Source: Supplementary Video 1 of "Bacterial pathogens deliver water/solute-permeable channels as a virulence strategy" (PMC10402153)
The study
The authors ask what the AvrE/DspE family of effector proteins, which plant-pathogenic bacteria inject into host cells, do biochemically. They express the proteins in Xenopus laevis oocytes and also use liposomes and infected plants.

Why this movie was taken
It is an osmotic challenge of oocytes expressing AvrE, from Pseudomonas syringae. Two panels, five oocytes each: left, labelled Control (per the methods, control oocytes were injected with water); right, labelled AvrE, 20 ng cRNA injected per oocyte. After 24 h for protein expression, oocytes were moved from 200 mOsm saline to 40 mOsm saline (diluted 5-fold in pure water). Colour images under a stereomicroscope (7.5x); no fluorescent marker, colours are the cells' own appearance. One image every 20 s, played at 3.33 images per second, so movie frames repeat. The methods give 10-20 min of imaging for this kind of assay; this movie's exact duration is not stated. No clock or scale bar is visible.

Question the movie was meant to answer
How do oocytes with and without AvrE respond over time to low-osmolarity saline, and do the two groups differ?

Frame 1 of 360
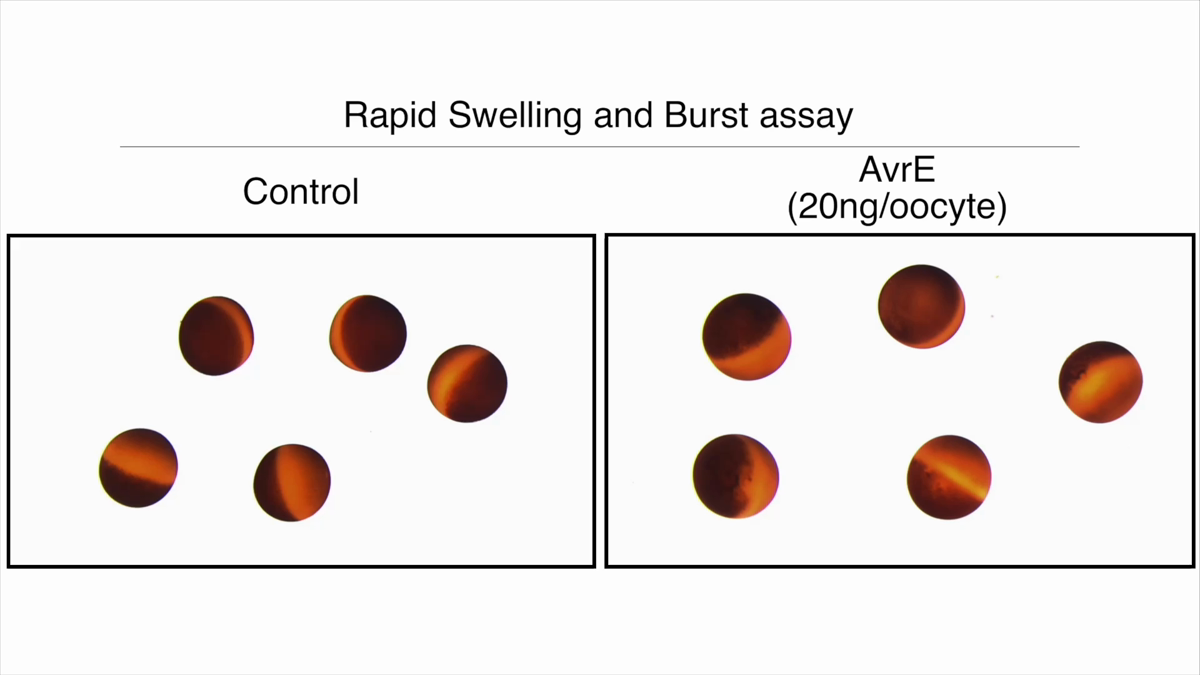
Each *Xenopus* oocyte is a single giant cell, with a dark animal hemisphere (melanin granules held in the cortex) and a pale, yolk-rich vegetal hemisphere. Its folded plasma membrane and actin cortex normally sit inside a fibrous vitelline envelope. Frog oocytes let water through slowly: in a similar test of bullfrog oocytes, water-injected cells did not visibly swell in 5 min, while aquaporin-expressing ones swelled and began to break (PMC5936062). Moving cells from 200 to 40 mOsm creates a steep inward drive for water, so swelling rate reports mainly how easily water crosses the membrane, while bursting reports when membrane and envelope can no longer hold the volume. The experiment asks whether AvrE, made from injected cRNA, changes that.

All ten cells are intact, with smooth edges and no leaked yolk. The AvrE oocytes are already about 9% wider than controls (some 30% in volume if spherical), and slightly rounder. They probably swelled during the 24 h of expression or just before this image; oocytes making the related DspE also start about 9% wider in the study's companion movie, though differing starting sizes remain possible. In at least three AvrE cells the pigment border is locally ragged or pitted, while the controls keep clean borders. These may be injection wounds, perhaps held open by swelling, or cortex that AvrE has disturbed; the controls' own injection sites may face away.

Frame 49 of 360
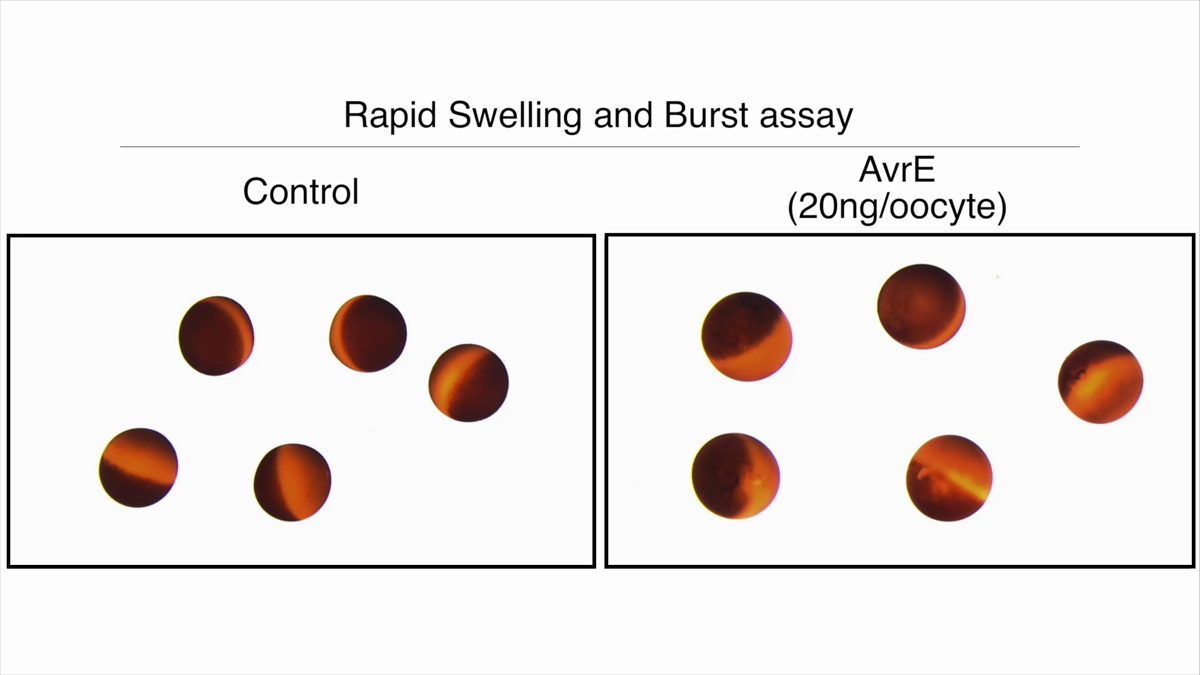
The AvrE oocytes are taking up water far faster than the controls, and in two of them the surface is starting to give way. AvrE cells widen by about 1.5–2.5% in roughly 2 min, or some 5–7% in volume if spherical, while controls gain only 0.2–0.4% in width, about seven times less. With the same external drop on both, AvrE cells probably have higher water permeability, through the protein itself or a change it causes in the oocyte, though extra internal solute would also speed water entry. Swelling alone cannot tell these apart.

In the AvrE cell nearest the panel's lower centre, a short pale spur beside the pigment border lengthens into a curved streak. Later a pale spot forms in its lower-left neighbour. Both lie where the pigment was already ragged, so a local weak point is giving way. The injection wound is a strong candidate: the authors report that DspE oocytes burst mainly there, where the extracellular coat is weaker. Yolky cytoplasm is probably pushing through, though pigment pulling aside could look similar. Both outlines stay round, but a small extrusion facing the viewer would look enclosed, so whether the vitelline envelope still contains it cannot be told.

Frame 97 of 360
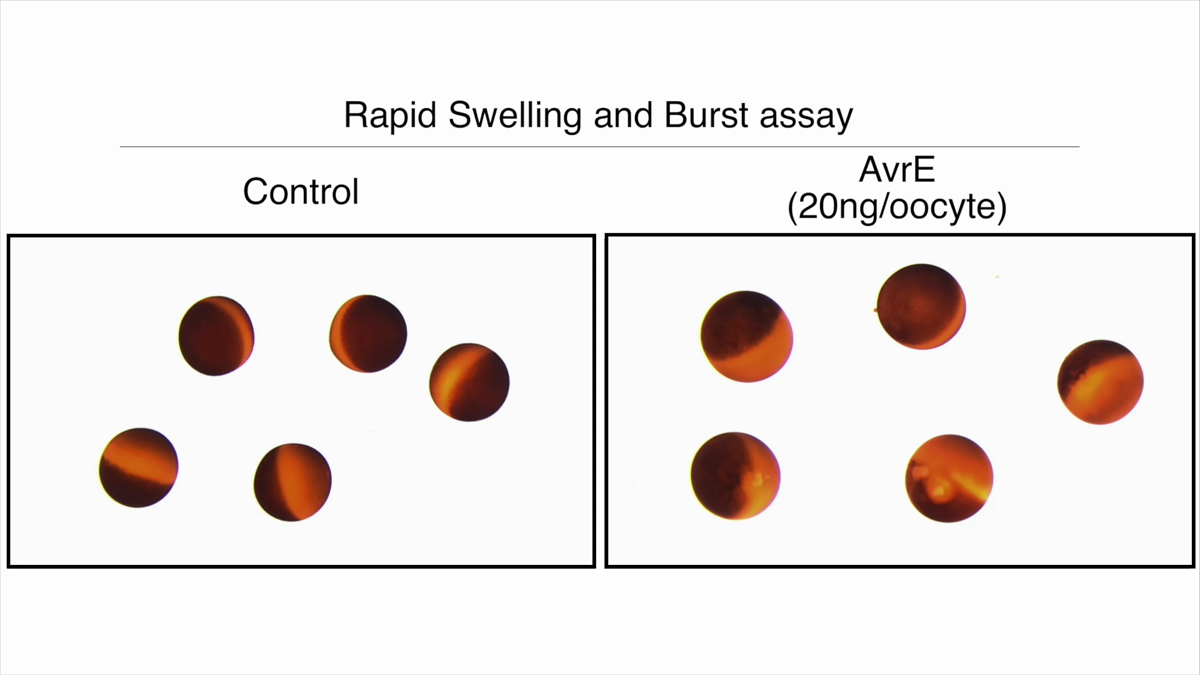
The AvrE oocytes keep swelling while their surfaces fail at more sites. In the lower-centre AvrE cell, a second pale patch appears in the pigmented cortex early in the interval, at a spot already pitted at the start, and grows into a rounded mass with a bright centre, while the first streak thickens into a lobe. This steady growth favours yolky cytoplasm pushing through breaks over pigment simply pulling aside. The mass overlies the cell from this view, so the vitelline envelope may hold it or may already be pierced. The lower-left cell's pale spot enlarges only slightly.

The uppermost AvrE cell develops a tiny nub on its edge that persists and grows, perhaps cytoplasm squeezing through a local weak point in the envelope, or a membrane bleb. Its swelling slows at the same time, to only about 0.6% in width, as a small leak would predict.

The other four AvrE cells widen by a further 1.6–2%, close to their earlier rate, so water is still entering fast. The upper-left one, the largest, shows no break, so size alone does not predict failure; local weak points probably matter too. Controls stay intact and widen by only about 0.3%.

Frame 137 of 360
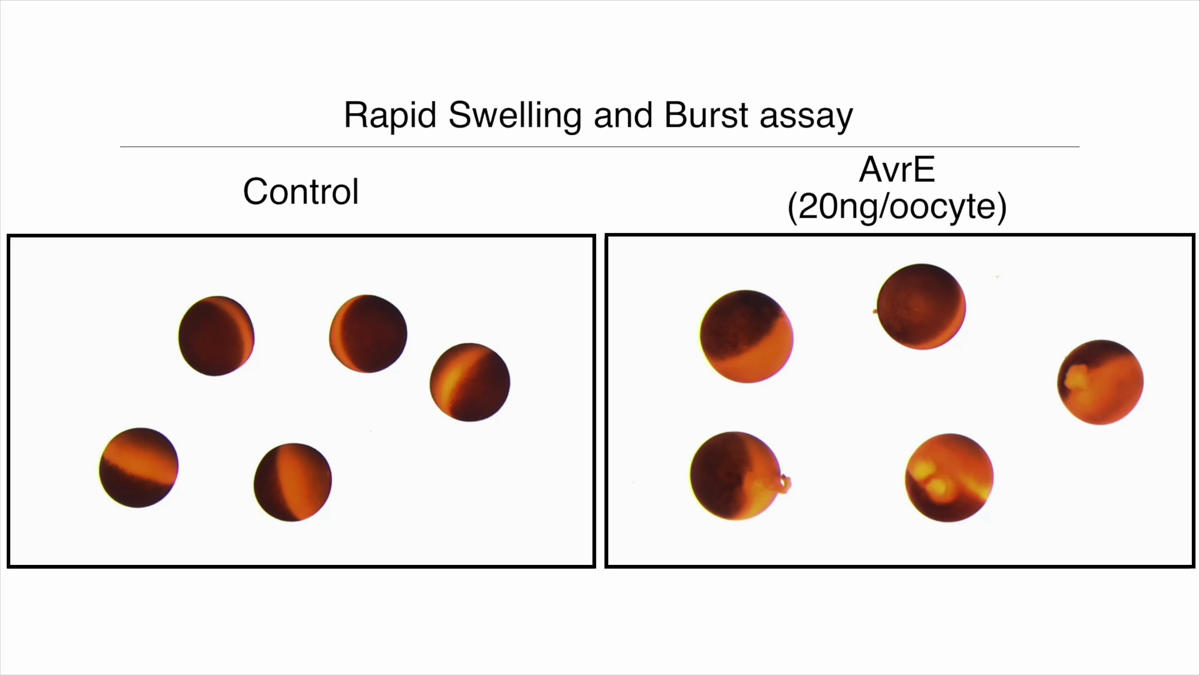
A third AvrE oocyte has now ruptured its surface, and a second is pushing contents clear of the cell. In the lower-left cell, the small pale spot extends toward the edge, pokes past the outline midway through the interval, and ends as a curled extrusion. That is probably yolky cytoplasm squeezed through a hole in membrane and envelope by internal pressure. In the rightmost cell, a pale lobed mass emerges at the ragged pigment border and keeps growing. Both masses in the lower-centre cell also enlarge and brighten. The lower-left extrusion was hidden against the cell until it reached the edge, so the masses still seen face-on in the other two cells may also lie outside the envelope.

Swelling now differs with the state of the surface. The unbroken upper-left cell still widens by about 1.5%, the lower-left by about 1%, the lower-centre and rightmost cells by about 0.6%, and the uppermost, with its nub, hardly at all. Leaks probably relieve part of the pressure, and the envelope may also resist stretching. Controls, under the same osmotic drop, stay intact and widen by only about 0.3%.

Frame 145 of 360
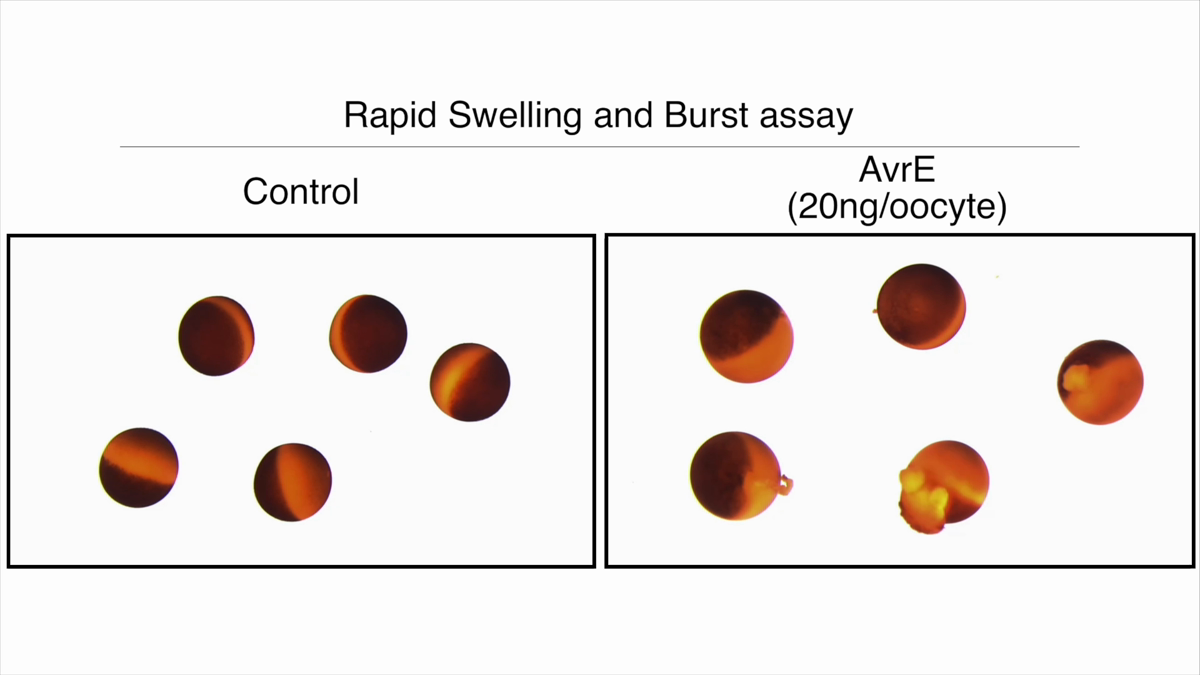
The lower-centre AvrE oocyte has burst openly. A ragged mass of yolky contents now spills through the pigmented hemisphere and well past the outline, where the two earlier pale masses had marked weak points. Those masses now adjoin the spill, so the separate breaks have probably torn into one larger opening. The spill's dark, frayed rim is probably pigmented cortex carried out with the yolk. After slow leakage, this sudden failure suggests that the tear spread once the membrane and envelope could no longer hold the internal pressure. The remaining cell body looks perhaps 5–8% narrower, consistent with contents leaving and tension falling, though the spill hides part of its edge and the cell may have turned.

The rightmost AvrE cell's lobe and the lower-left cell's curled extrusion change only slightly, and the upper two AvrE cells keep their outlines. Small leaks can therefore persist without immediate collapse. All controls remain intact and show no measurable swelling over this short interval.

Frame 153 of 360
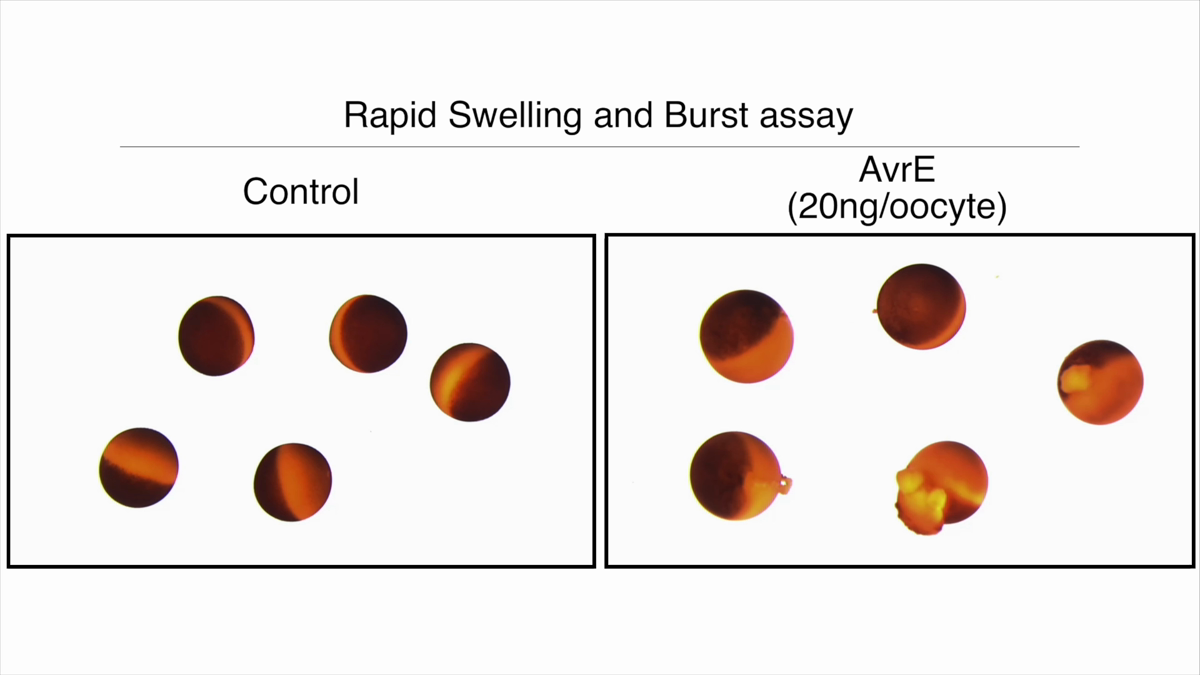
The burst has slowed to an ooze. In the lower-centre AvrE oocyte, the spilled yolk creeps only slightly farther outward while keeping its lobes and frayed, dark rim, and the remaining cell body barely changes in size. The opening probably relieved most of the pressure, leaving thick, platelet-packed yolk to flow out slowly. Its cohesion suggests that the contents are not dispersing readily into the dilute saline, at least so far.

The rightmost AvrE oocyte is still under enough pressure to feed its leak: the pale lobe broadens a little and brightens toward the nearby cell edge. It has not torn open as its neighbour did, so its breach probably remains local. The lower-left cell's extrusion keeps its curled form without clear growth, yet its body still widens by about 0.2% over this 20 s, so its opening is probably narrow or plugged and the cell is still filling.

The upper-left AvrE cell also keeps swelling at about that rate, and a small dark irregularity at the edge of its pigment border now just reaches the outline, perhaps an early weak point. The uppermost cell and all five controls show no new break and almost no change in size, so failure remains confined to AvrE cells.

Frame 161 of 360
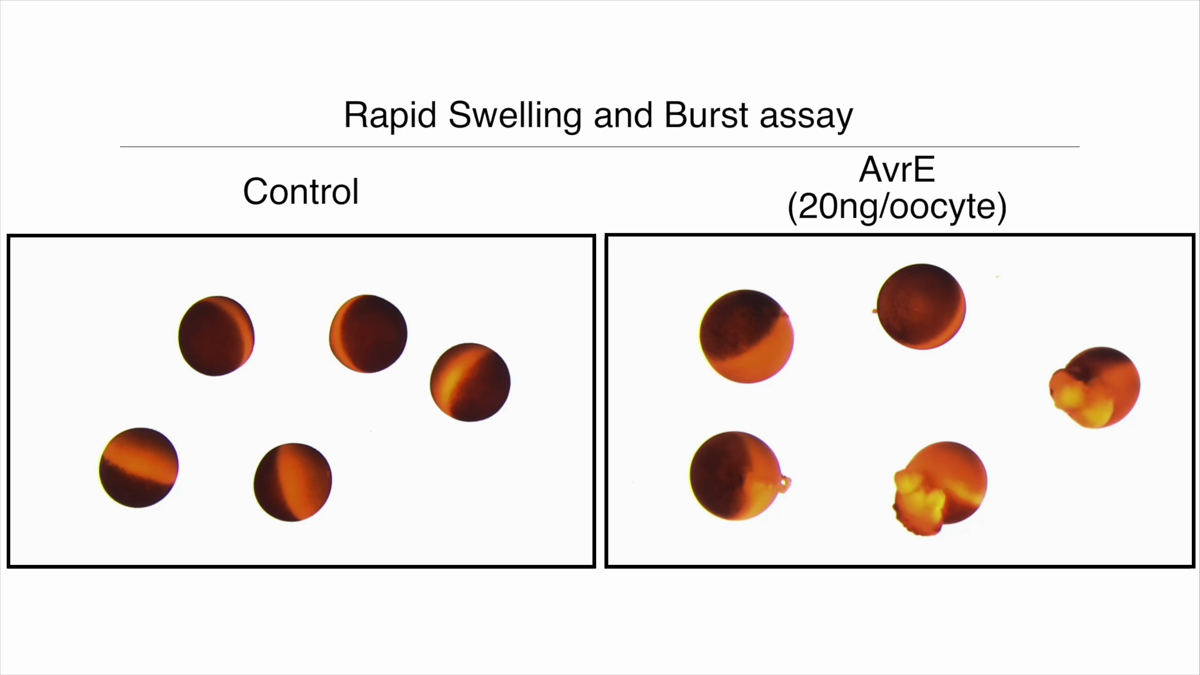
The rightmost AvrE oocyte has now burst openly, the second to do so, within a single 20 s step. Its pale lobe has become a multi-lobed mass of yolky contents bulging past the outline, and a new bright lobe lies farther down, on the vegetal side. The breach stayed local only briefly: it has probably torn outward from the pigment border into weakly pigmented surface, as in its lower-centre neighbour. Dark patches on the outer lobe are probably cortex carried out with the yolk. The curve of its free edge has tightened by roughly 8%, consistent with lost contents and tension, though the spill hides much of the outline.

The repeated sequence of small leak, growth, then sudden tear suggests that an early break predisposes a cell to rupture while water keeps entering. The lower-left cell, still swelling slightly behind its stable extrusion, shows that the delay varies.

In the first burst cell, the yolk creeps out only slightly. The upper-left AvrE cell now has a tiny bump on its outline where the pigment border meets the edge, probably the start of a breach, while the cell itself goes on swelling. Controls remain intact and almost unchanged.

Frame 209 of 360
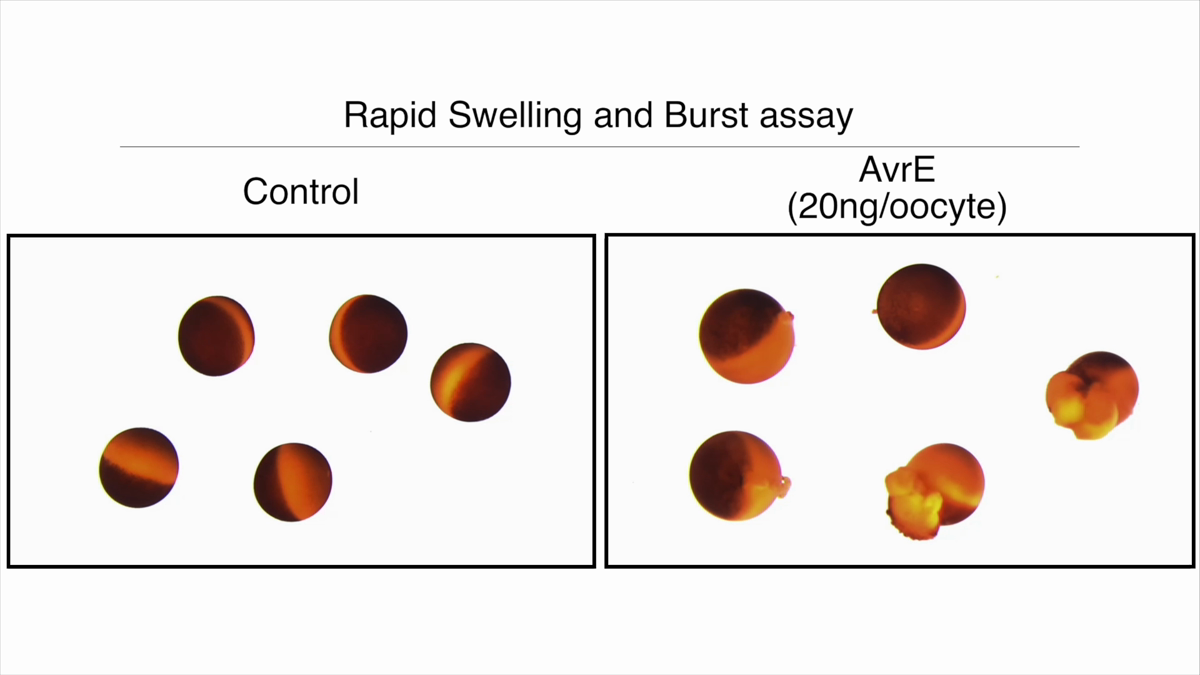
The upper-left AvrE oocyte, the fifth to show a defect, is beginning to fail: the small bump where its pigment border meets the edge grows gradually into a nub, probably a breach, though a membrane bleb could look similar. Its body still widens by about 1.3% over these 2.7 min, so the opening is too small to stop water filling the cell. The lower-left oocyte likewise widens by about 1% while its extrusion hardly grows, so it remains under load despite its leak. All five AvrE cells now have a surface defect, mostly at or near the pigment border. Two have burst, and the uppermost cell keeps a nearly stable nub and a constant size, so its inflow and leak may be roughly balanced.

The rightmost oocyte keeps emptying after its tear. Its yolky lobes broaden steadily and bulge farther past the vegetal edge while the curve of its free edge tightens by another 2–3%, so some pressure or elastic recoil probably still drives outflow. The lobes stay rounded and cohesive; membrane re-forming over the exposed yolk might be slowing dispersal. The lower-centre cell only oozes slightly outward.

Controls remain intact and widen by only about 0.4% under the same osmotic challenge.

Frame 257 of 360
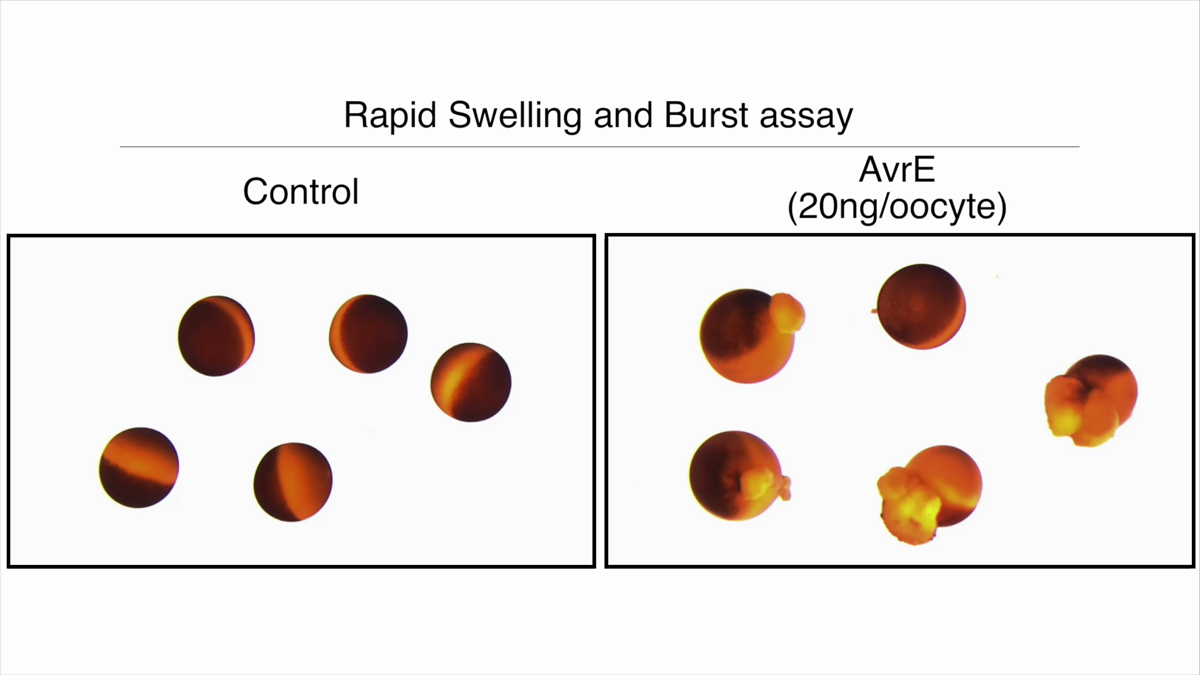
The upper-left AvrE oocyte is now extruding its contents in earnest. Its small nub swells steadily into a rounded, opaque lobe over a third of the cell's width, favouring yolky cytoplasm forced through a breach over a membrane bleb. The nearby pigment border also turns ragged, so the cortex is probably being pulled or torn around the opening. The body goes on swelling until about the middle of the interval, then loses about 1% in width as the lobe enlarges: outflow has overtaken water entry.

The lower-left oocyte follows the same order. Its body swells slightly more, then a pale mass emerges late in the interval at its pigment border, inward from the old extrusion, and grows quickly while the body starts to shrink. Its first opening was probably too narrow or too plugged to relieve the inflow, so pressure found another weak point.

The two burst cells' spills keep creeping outward. The uppermost cell's nub lengthens slightly and its body shrinks by about 0.2%, hinting at a slow leak. Controls remain intact and widen by only about 0.4%, so an osmotic drop alone is not enough to cause these breaks on this timescale.

